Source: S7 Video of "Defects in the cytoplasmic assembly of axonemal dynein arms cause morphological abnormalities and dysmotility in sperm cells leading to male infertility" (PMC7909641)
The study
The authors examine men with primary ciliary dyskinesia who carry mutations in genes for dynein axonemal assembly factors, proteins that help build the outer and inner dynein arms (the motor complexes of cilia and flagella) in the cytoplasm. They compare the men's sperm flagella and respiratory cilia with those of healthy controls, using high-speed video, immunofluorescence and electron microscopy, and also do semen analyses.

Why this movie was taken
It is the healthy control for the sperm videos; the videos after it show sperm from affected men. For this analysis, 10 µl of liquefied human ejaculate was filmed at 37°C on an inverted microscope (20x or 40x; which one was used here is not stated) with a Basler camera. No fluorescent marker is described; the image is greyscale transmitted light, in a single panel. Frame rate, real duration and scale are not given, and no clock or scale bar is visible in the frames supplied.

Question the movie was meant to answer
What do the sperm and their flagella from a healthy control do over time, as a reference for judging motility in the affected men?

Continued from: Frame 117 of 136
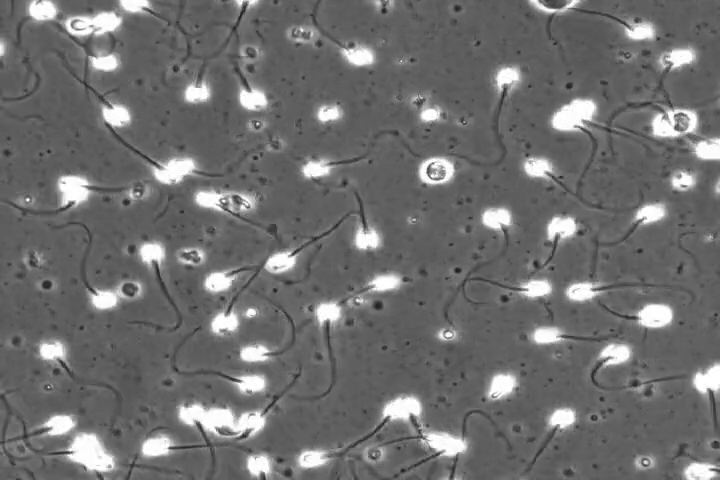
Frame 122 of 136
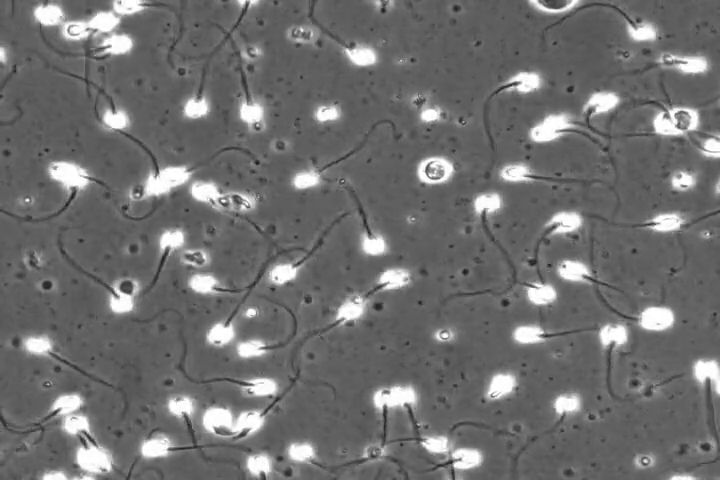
The motors keep sending bends off the tip and reorienting the heads. Next to the cluster that contains a granular round cell, one sperm forms an arch behind its midpiece by frame 119. By frame 120 its proximal tail is straight and the curvature lies in the outer flagellum, while its head advances about one length and changes from solid bright to outlined oval, again consistent with rolling. Its neighbour passes a deep arc outward over the same frames and also straightens.

Bends starting near the base steer other cells. The bright clump splits into two heads by frame 119, and the upper one's tail curls sharply behind its head. Farther off, a sperm with a nearly straight tail bends proximally by frame 120, swings its head through roughly an eighth of a turn or more, and swims toward a neighbour. Another reaches a small dark round body and stays overlapping it, its S-shaped tail becoming one broad arc.

The long-arced tail on the oval head remains unchanged despite a motile neighbour crossing it, strengthening the case for immotility.

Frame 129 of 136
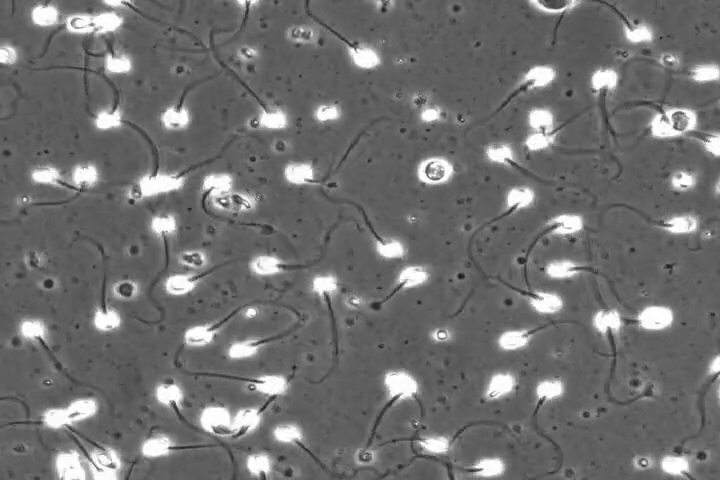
The dynein motors reverse the bend in one flagellum within this interval. Between the elongated particle and the dark round body, a sperm starts with a deep curve in its tail. The curve flattens by frame 125, and by frame 128 an arch of opposite sense rises behind the midpiece while the head advances about one length. This fits dynein activity switching sides of the axoneme.

The sperm beside the elongated particle bends sharply just behind its head by frame 127, so its tail wraps round the particle while the head moves little. The sperm that had overlapped the dark body swims clear by frame 127 and leaves the body in place, so that contact was not lasting adhesion either. A sperm lying along a neighbour's tail swings through roughly an eighth of a turn and pulls free.

Two merged heads resolve into pairs elsewhere, while the two side-by-side heads in the lower cluster merge as their tails keep reshaping. The long-arced tail on the oval head still does not change, consistent with immotility.

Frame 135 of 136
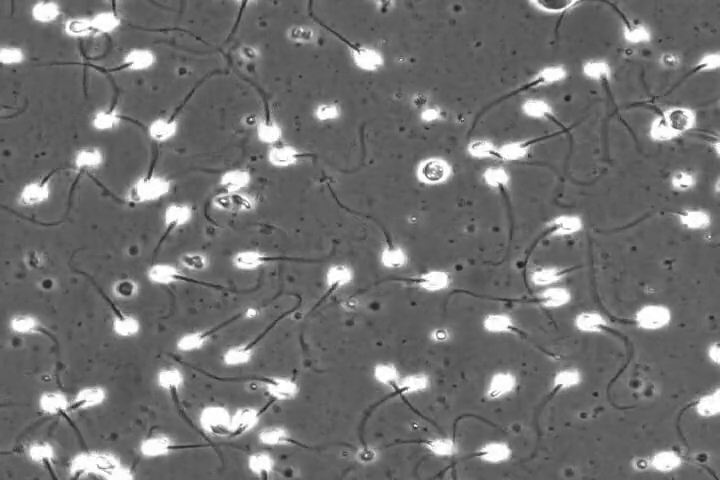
The healthy flagella are still starting bends and passing them tipward as the movie nears its end. In the sperm beside the dark round body, a sharp bend behind the midpiece at frames 130-131 moves outward, leaving the proximal tail straight and only a hooked end by frame 135. Its head turns through roughly an eighth of a turn and advances about one length, as expected from tipward dynein-driven sliding and head recoil. Its neighbour's tail swings from one side of its head axis to the other, reorienting that cell too.

Contacts remain reversible: the merged heads in the lower cluster separate again, and one sperm leaves a partner only to meet another. The long-arced tail on the oval head stays unchanged as its motile neighbour moves off, consistent with immotility. The sperm that restarted near frame 103 again holds a smooth arc throughout this interval, so it beats in bouts.

As a reference, this control shows widespread, propagating, reversing bends that propel and steer sperm, alongside a few apparently immotile cells and at least one that plainly stops and restarts. Without a time scale, neither beat frequency nor swimming speed can be stated.

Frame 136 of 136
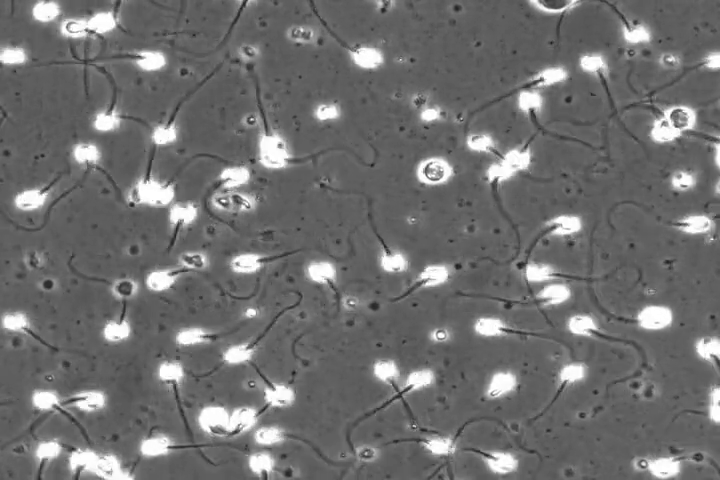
The motors start a reverse bend at the base before the previous one has left the tip. In the sperm by the small particles below the elongated one, the flagellum was straight proximally with an upturned outer end; now an arch of opposite sense rises behind the midpiece while the outer curve remains, making an S. This fits dynein activity switching sides near the base while the earlier bend persists farther out. A sperm nearby swings its proximal tail from one side of its head to the other and shifts less than a head length, again showing steering.

Elsewhere, approaching heads merge into two new overlaps. The oval head's long-arced tail barely changes, supporting immotility; the sperm that beats in bouts also keeps its arc, so it is still paused.

Motile cells changed in this single step about as much as in two ordinary ones, and every eighth step earlier was smaller than the rest, so frames are not evenly spaced in time. Tails still change gradually from one frame to the next, so the eight-frame cycle of one sperm near the start stands for that cell, while several others beat more slowly.

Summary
Each sperm is driven by its axoneme, in which dynein arms are known to slide neighbouring doublet microtubules and bend the flagellum. By frame 15 most cells were visibly beating, and by frames 24–32 bends travelled from midpiece to tip and alternated in direction. The strokes moved heads forward about one length over several frames and swung them from side to side or round, steering the cells (frames 40–62, 94–111). Heads alternated between oval and compact bright forms, probably by rolling. By frame 136 a new reverse bend rose at one base before the earlier one had left the tip.

Not all flagella ran continuously. One sperm held a long arc to frame 13, beat until about frame 65, stopped after a head-on collision, restarted near frame 103 and was still again from about frame 122. A hooked tail, nearly fixed until frame 65, then opened and closed slowly. A few cells never visibly moved their tails, notably the oval head with a long-arced tail.

Crowding shaped progress. Sperm collided, overlapped and usually separated while still beating (frames 56–67, 111–135). Those around the central granular round cell dispersed: several touched it at frame 1, and the last held head pulled clear by frame 80. Bright heads in view became more numerous, so more sperm entered or came into focus than left. Times are frame numbers only.

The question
Most sperm from this healthy man generate repeated bends that propagate tipward and reverse, propelling and turning the cells; a minority appear immotile, and some stop and restart. The movie answers this clearly as qualitative behaviour: frames 24–32, 80–88 and 129–136 show propagation or reversal, and frames 40 and 136 show the same unmoving arced tail. It answers only partly as a quantitative reference. One tail repeated its shape after eight frames, and head swings in motile cells mostly recurred every 8–23 frames, so beat rates differ. Without timing or scale, with unevenly spaced frames, these cannot become frequencies or speeds. The movie shows neither dynein arms nor the affected men, so it cannot itself link motility to assembly factors.

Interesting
1. A still tail was not always a dead one. Stops of about 35 frames followed by renewed bending rule out missing motors in that sperm, so scoring a short clip would miscount it. Human sperm are known to switch behaviour and occasionally arrest [PMC6736438], and switching can accompany calcium oscillations [PMC8812456]; calcium or contact as the cause here is a guess. Longer filming with calcium imaging would test it; a viability stain, then ATP reactivation, would sort the cells that never moved.

2. One sperm stayed at the central round cell for tens of frames, beating, then pulled away around frames 77–88. This could be weak adhesion or simple obstruction. Release is clear; the mechanism is uncertain. CD45 staining would test whether the round cell is a leukocyte, and beads of similar size would test obstruction.

3. One sperm below a small round body swung its tail base back and forth by roughly 65 degrees about every seven frames (frames 40–67). Large yaw from a slow beat fits better than bursts of turning, though it touched two objects on the way. Faster filming near and away from the glass would show whether surface drag slows and widens the stroke.

